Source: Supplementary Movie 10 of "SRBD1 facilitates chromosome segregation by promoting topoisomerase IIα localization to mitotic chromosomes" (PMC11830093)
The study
The authors use human HCT116 colon carcinoma cells in which both copies of the little-studied protein SRBD1 carry a degron tag (mAID-mClover), so that adding the auxin analogue 5-Ph-IAA rapidly destroys it. They film dividing cells to test what SRBD1 does in mitosis, and whether it interacts with the condensin complexes that help shape mitotic chromosomes.

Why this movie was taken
It belongs to a set comparing control siRNA with siRNAs against condensin I or condensin II subunits. Here degron clone 1 was transfected for 48 h with siRNA against CAP-H2, a condensin II subunit, held in G2 with the CDK1 inhibitor Ro-3306, given 1 µM 5-Ph-IAA for 1 h to degrade SRBD1, then washed and released into mitosis just before imaging. Red is H2B-mCherry, marking chromatin. Single panel, live spinning-disk confocal, 60x objective; stacks of 12-16 planes 1 µm apart, stated as every 2 min for synchronized cells. No clock or scale bar is visible in the two frames checked; file frames may be repeated.

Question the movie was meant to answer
How do the chromosomes behave through mitosis when both SRBD1 and CAP-H2 are depleted?

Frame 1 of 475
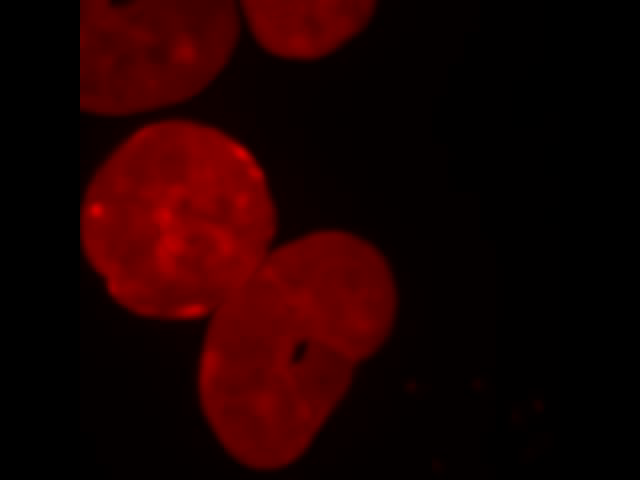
These HCT116 nuclei are still intact and interphase-like, as expected just after release from a G2 block. H2B-mCherry, which is built into nucleosomes, fills each one smoothly out to a sharp border, with no separate chromosome threads. The roundest nucleus has brighter patches along its rim and around darker interior regions, probably heterochromatin at the lamina and around nucleoli. Early prophase compaction could look similar, so this nucleus may be the closest to mitosis. Its neighbour is lobed with a small gap, either a folded nucleus or two nuclei overlapping. The lobing need not come from the knockdown, because a companion cell given non-targeting siRNA with SRBD1 intact also starts with a kidney-shaped nucleus.

Normally, washing out Ro-3306 frees CDK1 to drive cells into mitosis. In other work, condensin II, already nuclear, begins shaping chromosomes in prophase, and condensin I gains full access once the nuclear envelope breaks down (PMC6028534). Together with topoisomerase II, they make compact, stiff, disentangled chromatids that the spindle can align and separate. Here siRNA targets condensin II's kleisin subunit, CAP-H2, and SRBD1 was degraded only in the last hour, though H2B reports neither loss. The test is whether chromosomes lacking both can still condense, align and separate cleanly, with condensin I left untargeted.

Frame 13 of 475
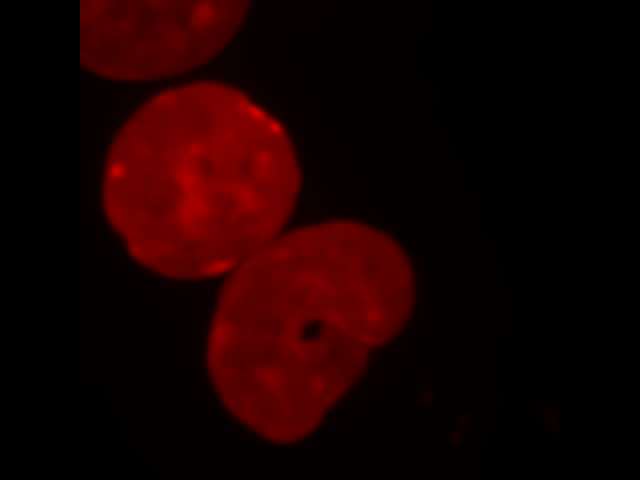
The cells have not visibly entered mitosis. Every nucleus still in view keeps a sharp border, and H2B shows no chromosome threads. The roundest nucleus keeps nearly the same bright rim patches and interior pattern, with no progressive coarsening. That favours stable heterochromatin around the lamina and nucleoli over advancing prophase and weakens the earlier hint, although slow early compaction could still be missed. Several file frames look like repeats, so this interval may cover only a few real time points, too few to suggest a delayed entry.

The lobed nucleus has shortened and rounded slightly, and its gap has changed from a slit to a rounder opening. Its two lobes stay together, which fits one folded nucleus, though overlapping nuclei remain possible. Cytoskeletal forces may be reshaping it, perhaps as the cell begins to round, but a small change in focus could contribute. CDK1 activity is probably still building toward the mitotic threshold after washout, so the effect of losing SRBD1 and CAP-H2 on chromosomes is not yet tested.

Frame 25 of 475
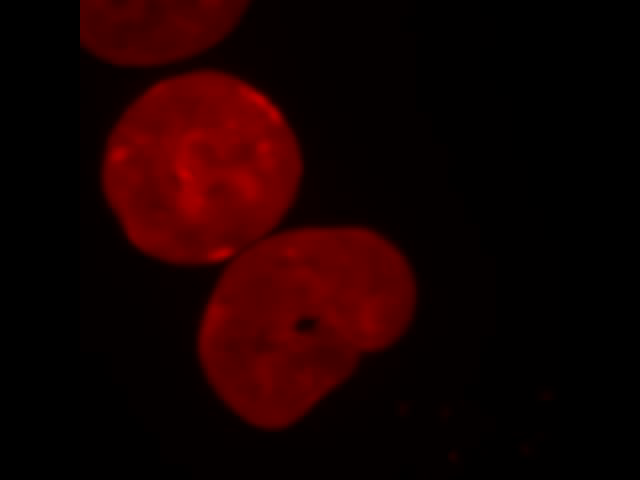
The cells remain in G2 or at most very early prophase. The nuclear borders stay sharp, no threads have appeared, and H2B has not visibly concentrated into condensing chromosomes. In the roundest nucleus, the rim patches persist in the same places, and the chromatin around the dark, probably nucleolar regions forms a slightly clearer arc. One rim patch fades at the same time, so a small change in focal plane or local chromatin movement explains this better than genome-wide compaction.

The lobed nucleus goes on shortening, but only by about 2%, and no longer broadens; its neighbour keeps its size, so this is more than drift. Its gap narrows slightly again, but the notch between the lobes remains. The envelope is therefore probably intact and being gently reshaped by cytoskeletal forces, perhaps with early cell rounding, although H2B cannot show the cell cortex. Only two new time points, about 4 min, have passed, so this says nothing yet about delayed entry.

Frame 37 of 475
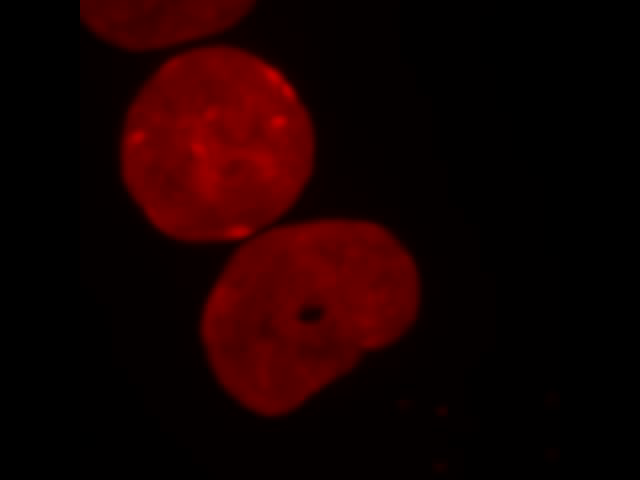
The cells have still not visibly entered mitosis. All the nuclei keep smooth, sharp borders, and H2B shows no separated chromosome threads. Both nuclei shift the same way, the roundest about two and a half times as far as its lobed neighbour. Part of this may be drift shared by the whole field, but the difference is real movement: its rim patches hold their places, so the whole nucleus is being carried along, probably by cell movement or early rounding. Its rim arc now looks like two foci and a few spots are crisper, while the chromatin between them stays diffuse. This could be local heterochromatin tightening, but a small focal shift would look the same, so it is not evidence of prophase.

The lobed nucleus has nearly stopped shortening, its notch is shallower and its gap has reopened slightly. The gap therefore fluctuates rather than steadily closing, which fits a flexible, folded nucleus. Only two new time points, about 4 min, have passed, so this remains a normal wait after CDK1 release rather than a depletion effect.

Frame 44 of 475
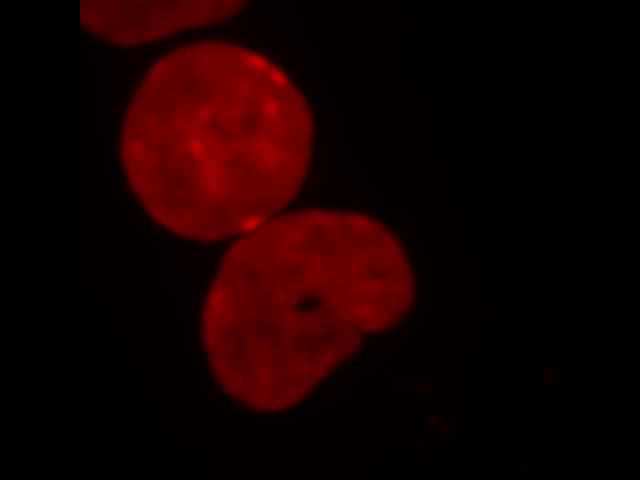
The cells are still before visible mitotic entry, but the roundest nucleus is now turning as a single body. Its rim foci and the spot just inside them all shift around its centre in the same direction, by roughly ten degrees, while keeping their spacing. Heterochromatin is therefore not moving independently: it probably remains tethered to an intact lamina, while motors or actin flow pull on the envelope, perhaps through LINC complexes. One focus on the far side fades as the nucleus turns, fitting a slight tilt or focal shift rather than decompaction.

The lobed nucleus flattens its gap, and its notch sharpens again, so its outline still fluctuates rather than rounding steadily. Its H2B is slightly more mottled, which could hint at early compaction, but a new optical section would look similar and no threads are resolved. With only about two apparent new time points, chromosome folding without SRBD1 and CAP-H2 remains untested.

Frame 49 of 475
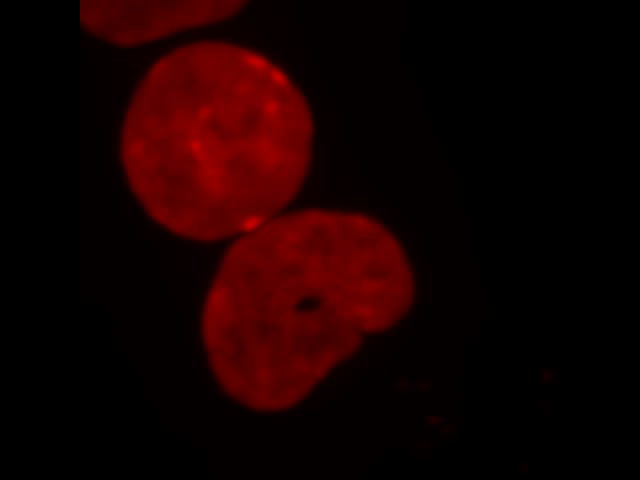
The cells did not visibly change: the roundest nucleus keeps every heterochromatin focus in place and the lobed one keeps the same gap and notch, with no H2B threads and both borders sharp. The match is so close, even in fine texture, that these file frames are probably repeats of one time point. The stillness therefore does not show that the roundest nucleus has stopped turning, that CDK1 activation has stalled, or that losing SRBD1 and CAP-H2 delays mitotic entry.

The faint mottling in the lobed nucleus is also unchanged, which neither supports nor weakens early compaction, since the same optical section may simply be shown again. The chromosomes have yet to meet the test of condensing without these two proteins.

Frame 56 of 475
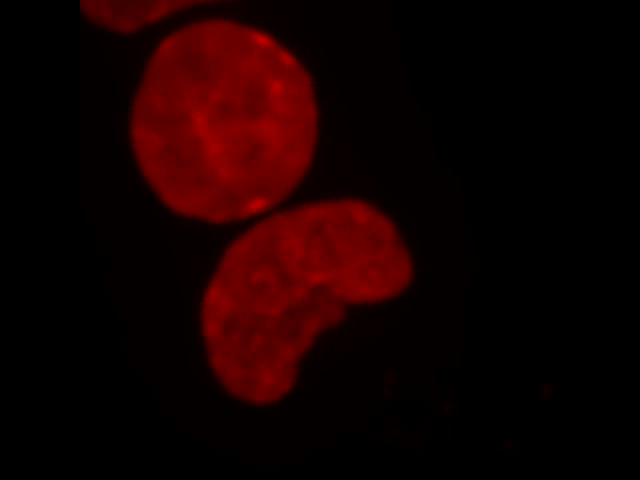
The lobed nucleus is folding into a deeper kidney shape, and its chromatin looks coarser. Its enclosed gap disappears while the notch widens into a broad bay, with a dim shelf of H2B between the lobes. This favours one folded nucleus, its gap part of a cleft now cut differently or opening outward. Microtubule motors or actin may be indenting the envelope, but a focal shift could contribute.

Its H2B now forms brighter patches and arcs around dark, probably nucleolar regions. This is the strongest hint yet of early compaction, though a new optical section remains possible and no separate threads are resolved. The roundest nucleus keeps its diffuse chromatin and most foci in place, moving without further clear rotation. If either nucleus is nearing prophase, the lobed one now looks the better candidate, contrary to my first guess. Only about two new time points are apparent, so chromosome shaping without SRBD1 and CAP-H2 is still untested.

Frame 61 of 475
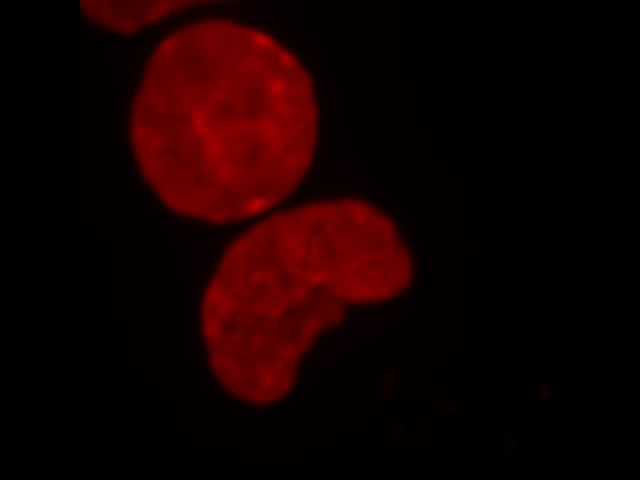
The cells did not visibly change: the lobed nucleus keeps the same bay, dim shelf of H2B and chromatin arcs, and the roundest nucleus keeps every heterochromatin focus in place. Even the fine texture matches apart from slight softening from compression, so these file frames are probably one time point shown repeatedly, and no biological time need have passed.

The coarser chromatin in the lobed nucleus is therefore not confirmed by its persistence here. Early compaction should go on to resolve into threads at later time points, whereas a new optical section or a passing fold would leave the chromatin diffuse. Both nuclei still have sharp borders, so their envelopes are probably intact and most condensin I, largely cytoplasmic before envelope breakdown in other work, would not yet have full access to the chromosomes. How they fold without SRBD1 and CAP-H2 remains untested.

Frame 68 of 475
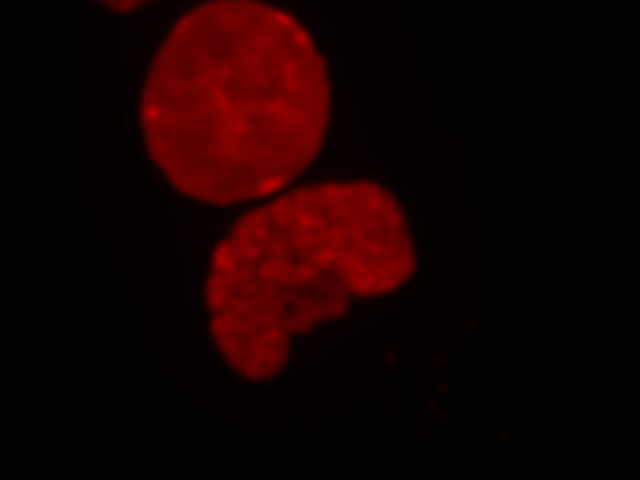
The cell with the lobed nucleus has probably entered prophase: its H2B, nearly even until the last step, breaks up into many small clumps and short bars separated by darker channels, right across both lobes. The roundest nucleus stays diffuse in the same image, regaining only a rim focus on its far side, so a focal shift alone is an unlikely cause. This strengthens the earlier hint of compaction.

The lobed nucleus keeps its overall outline, so its envelope is probably still intact, but its outer edge is becoming scalloped, as if condensing chromatin were gathering against the lamina. The bay also deepens around a broader dim shelf.

Rising cyclin B-CDK1 activity is probably driving this. Condensin II normally helps at this stage, so compaction beginning here suggests residual CAP-H2, or other contributors such as histone modification and topoisomerase II. The chromatin has begun to compact after the SRBD1 and CAP-H2 depletion treatments, but individual chromosomes are not yet resolved, so their shape and separation remain untested.

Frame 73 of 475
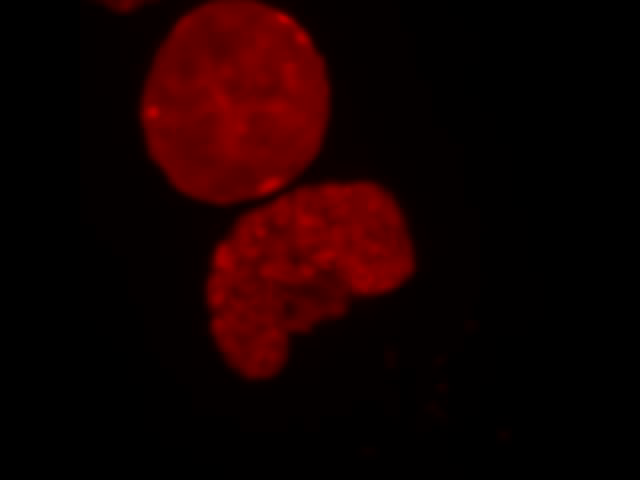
The cells did not visibly change: the lobed nucleus keeps the same H2B clumps, short bars, scalloped outer edge and dim shelf, and its rounder neighbour keeps every heterochromatin focus in place. Because even the fine texture matches, these file frames are probably one time point shown repeatedly, so the stillness does not mean that compaction has paused or that prophase is prolonged without SRBD1 and CAP-H2.

The prophase reading therefore still rests on a single time point. If it is right, the clumps should next thicken into separate threads while the dark, probably nucleolar spaces disappear, as nucleoli normally disassemble under rising CDK1 activity. A return to even chromatin would instead point to a focal change. The neighbour's diffuse chromatin shows only that the two cells are out of step, which is common after Ro-3306 washout.

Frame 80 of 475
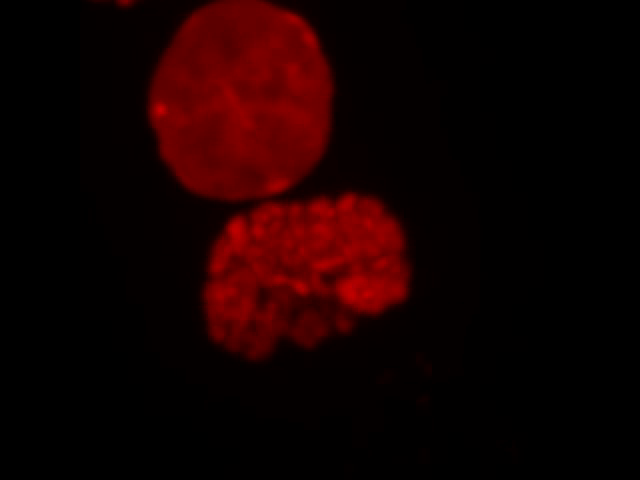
The lobed nucleus is advancing through prophase: over about two new time points, its H2B concentrates into brighter knots and short, thick rods with darker channels between them. Its neighbour's chromatin stays diffuse and even looks slightly smoother, so sharper focus is an unlikely explanation. The compaction reading no longer rests on one time point.

The outline first scallops along the side facing the neighbour, then all around, as the long lobe shortens and the dim shelf breaks into rounded lumps. Condensing chromatin is probably pulling in from a weakening or folding lamina. The chromatin still holds together as one nucleus-shaped mass, so envelope breakdown may be close, but H2B cannot show it.

Chromatin can therefore compact visibly after both depletion treatments, perhaps through residual CAP-H2, histone changes or early condensin I access. The rods are not yet separable as individual chromosomes, and with no control here, their thickness and the pace of compaction cannot be called abnormal.

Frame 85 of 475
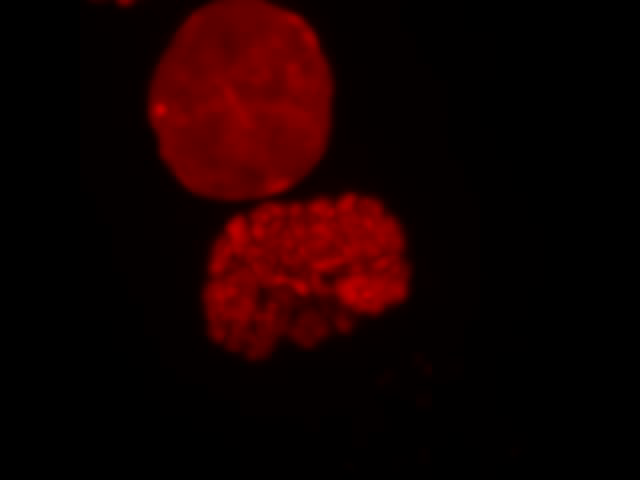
The cells did not visibly change: the prophase nucleus keeps every H2B knot, short rod and rounded lump in its bay, and its neighbour keeps the same rim foci and the faint bar and arc crossing its interior. Even the fine texture matches, so these file frames are probably one time point repeated, and the stillness does not mean that compaction has stalled without SRBD1 and CAP-H2.

The neighbour's bar and arc are not evidence of prophase, because they are isolated features in otherwise diffuse chromatin. They are more likely folds of the envelope or heterochromatin squeezed between nucleoli.

In the prophase cell, envelope breakdown would be suggested if the chromatin lost its kidney-shaped arrangement and began to move independently. Only then would condensin I normally gain full access, and spindle microtubules begin to test how well these chromosomes withstand pulling.

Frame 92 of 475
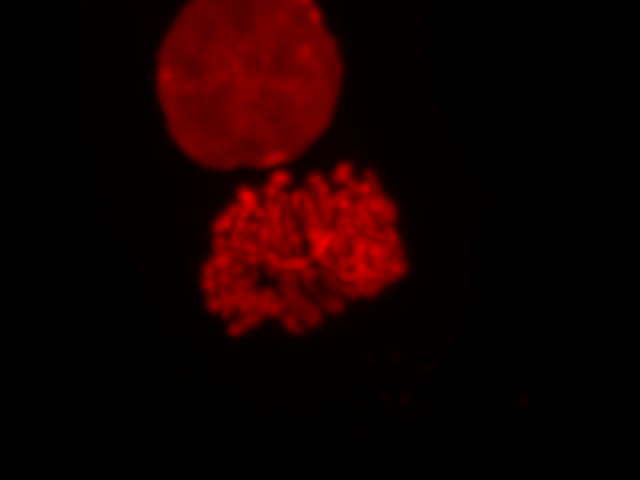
The cell with the lobed nucleus is in late prophase and has probably just reached envelope breakdown. Over about two new time points, its H2B knots resolve into thick rods, whose blunt ends first project along the side facing the neighbour and then around most of the border. The smooth kidney outline breaks up, and the bay fills with separate rods as its rounded lump disappears. A dark, probably nucleolar space opens within one lobe, then gives way to a bright knot where rods converge. Early spindle microtubules may be drawing chromosomes inward there, though overlapping rods would look alike.

Chromatin can therefore form distinct rod-like segments after both depletion treatments, perhaps with condensin I now gaining access. Many rods still touch, so this does not show that sister chromatids are disentangled or stiff enough to segregate.

The neighbour's chromatin stays diffuse, and its bar and arc fade, arguing further against prophase. Its border dents slightly beside the projecting rods, perhaps because the mitotic cell is rounding.

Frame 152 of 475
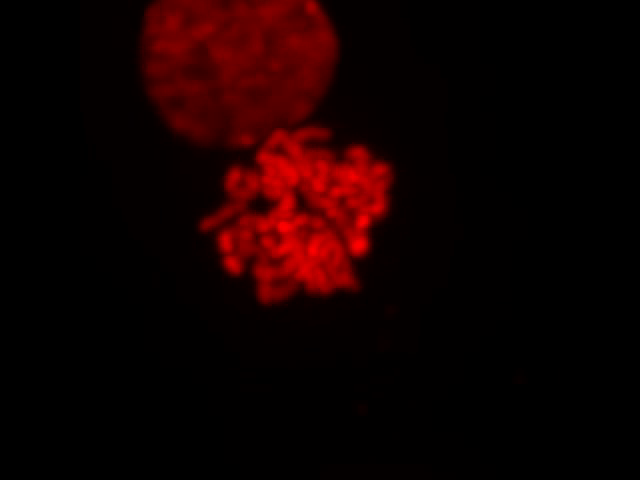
The lobed cell has moved into prometaphase, supporting envelope breakdown near the last note: its chromosomes abandon the kidney-shaped arrangement and move relative to one another. Long rods first converge on a common centre with their arms splayed outward. This rosette suggests microtubules holding centromeres inward while chromokinesins and growing microtubules push the arms out, though H2B shows neither spindle nor kinetochores. The rosette then loosens into an irregular cluster, with one arm reaching well beyond it.

The rods look shorter, thicker and brighter, so compaction continues after both depletion treatments, probably with condensin I's help. Several arms bend into hooks. Weak condensin II function could make them floppier, but spindle forces bend normal arms too.

No metaphase plate has formed after roughly 20 min. That is not a delay: a companion cell given non-targeting siRNA with SRBD1 intact is also still a rosette at this stage.

The neighbour is probably entering prophase. Its chromatin grows steadily more mottled over most of the interval, starting while its border is still sharp, so a focal shift alone is an unlikely cause; the border softens only at the end.

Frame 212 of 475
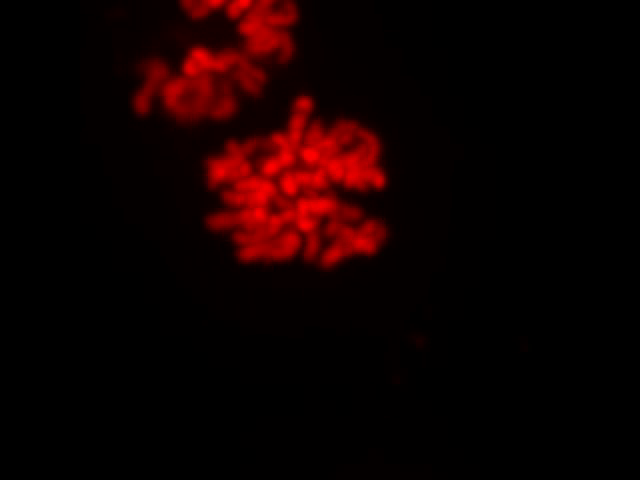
The first mitotic cell remains in prometaphase, with its chromosomes still rearranging. They spread into a rounder rosette with arms radiating outward, then crowd into an uneven cluster where many arms lie side by side and one juts toward the neighbour. Spindle forces are probably still moving the chromosomes without settling them into a plate, though a plate viewed down the spindle axis would also look like a rosette. About 40 min have passed since probable envelope breakdown. A companion cell with non-targeting siRNA and SRBD1 intact had by then drawn into a ragged band, so this cell may be slower, but viewing angle and ordinary variation between single cells could explain the gap.

The neighbour has now entered mitosis, continuing its early prophase. Its round nucleus first buckles into a lobed, bent shape, then its chromatin resolves into threads and separate thick rods. In other cells, dynein-driven microtubules indent the envelope before breakdown, which may explain the buckling. Its rods scatter in loose groups, suggesting the envelope has broken down. A second cell therefore forms distinct rods after both depletion treatments, but segregation remains untested.

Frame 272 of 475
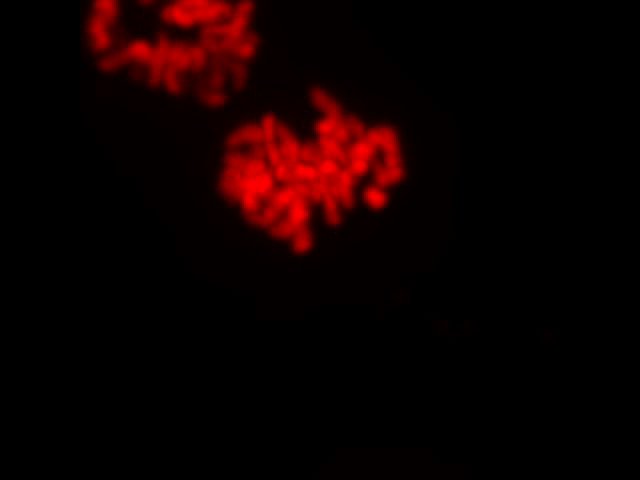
The first cell is still in prometaphase, and its spindle is probably tilting or gathering chromosomes unevenly. Its chromosomes first fill in as a round disc of arms, then over the second half of the interval draw into a broad band with a narrowed waist and wider ends. A rosette rotating from pole-on toward side view could do this, as could partial congression. Yet the band is thick and ragged: arms protrude from both faces, one hooks around the end, and a bright rod, perhaps seen end-on, lies at the edge. It is not a tight metaphase plate, and with rods still crossing the waist, the wider ends are not evidence of anaphase.

About an hour has passed since probable envelope breakdown. That is not clear evidence of slow alignment: a companion cell given non-targeting siRNA with SRBD1 intact still has a ragged band of similar thickness at this stage. An active spindle checkpoint is the likely reason for waiting.

The neighbour's rods regroup, ending as a loose arc around a dark space, perhaps where its spindle is forming.

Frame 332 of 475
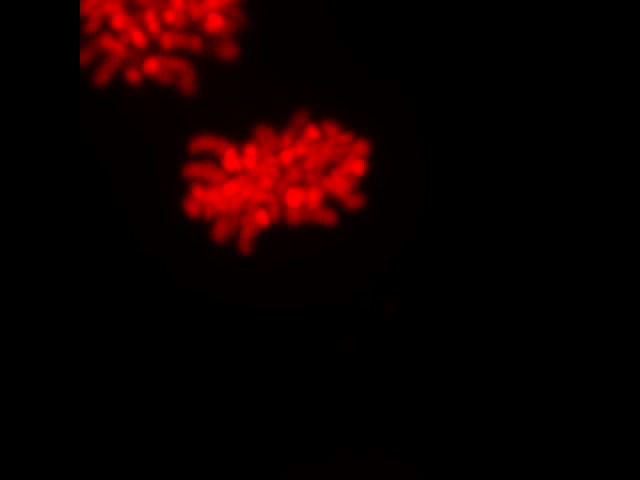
The first cell is still in prometaphase, gathering its chromosomes toward a plate without holding them there. Its ragged band first fills out, then tightens into a narrower, slanted band late in the interval, before arms splay from its ends and both faces again. The spindle may be rocking, or chromosomes may be leaving and rejoining the equator as kinetochore attachments are corrected; H2B alone cannot separate these. The isolated bright spot lengthens into a rod, supporting the end-on reading, and a rod in nearly the same place soon touches the cluster, probably the same chromosome moving inward.

No chromatid masses separate. About 80 min have passed since probable envelope breakdown. A companion cell with non-targeting siRNA and SRBD1 intact began anaphase at roughly 75 min, so any delay here is still small and within what single cells could show. The checkpoint is perhaps still active.

The neighbour's arc closes over its dark space as rods radiate outward, one briefly curling into a loop. Its arms can bend sharply, but this does not show abnormal softness.

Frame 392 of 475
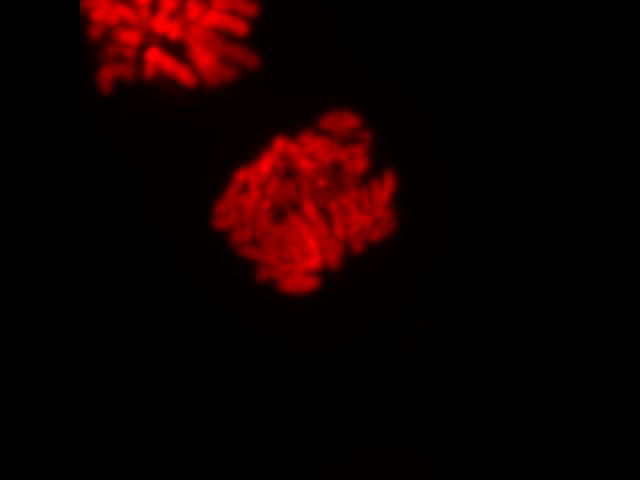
The first cell completes a metaphase plate and then probably triggers anaphase, its sister chromatids just starting to part. Its ragged band tightens along a slant over the first two-thirds of the interval; a few arms still protrude, but just before anaphase the plate is as narrow as that of a companion cell given non-targeting siRNA with SRBD1 intact. It then abruptly broadens into a mass of finer, dimmer threads, roughly a fifth narrower than the earlier rods as far as blur allows. That fits cohesin cleavage releasing single chromatids, and thick rods persisting next door argue against a focus artefact. The control's threads thin by a similar amount, so this is not a loss of compaction.

The mass widens mainly across the former plate. One edge now forms an arc, the other a comb of threads, with dark gaps opening between them. Chromatin still spans the middle, and a lump sits at each end. These could be trailing arms or unresolved catenation, but only about 4 min after onset the control's middle is also still crossed by threads.

Onset came about 95 min after probable envelope breakdown, against roughly 75 min in that control cell. The neighbour, with radiating, regrouping rods, remains in prometaphase.

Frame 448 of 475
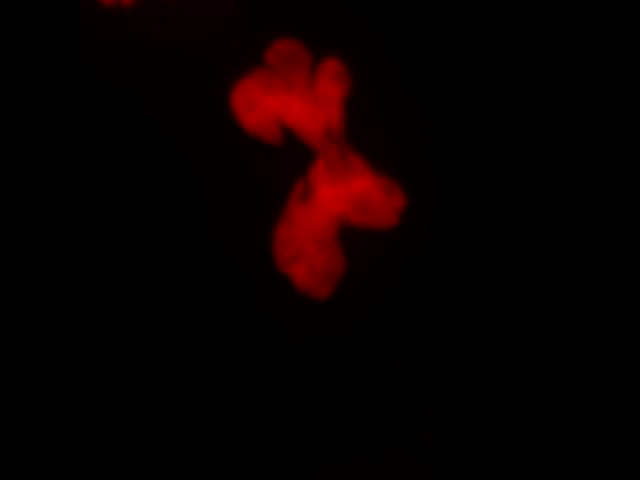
The first cell is failing to separate its sister chromatids and is leaving mitosis with its chromatin still joined. The two sets first move apart, with strands spanning the gap, but then their spacing stops growing for about 10 min and the middle stays half filled. A companion cell given non-targeting siRNA with SRBD1 intact clears its middle within about 10 min of onset. Here free ends splay outward as lobes while a broad sheet and a thinner side strand hold the middle together, so true bridges are likelier than overlap. The spindle is probably pulling on arms still linked, perhaps by unresolved DNA catenanes.

The threads meanwhile blur into smooth, dimmer lobes, suggesting decondensation and nuclear reformation despite incomplete separation. The sheet then narrows quickly to a waist between two lobed masses, probably squeezed by a cleavage furrow, though H2B cannot show one.

All this took about 20 min. Condensins normally help topoisomerase II unlink sisters, yet losing CAP-H2 is not an obvious cause: in a companion cell lacking SRBD1 but given non-targeting siRNA, the sets never draw apart at all. The partial separation here looks milder. The neighbour keeps thick rods as it leaves view, with no anaphase seen.

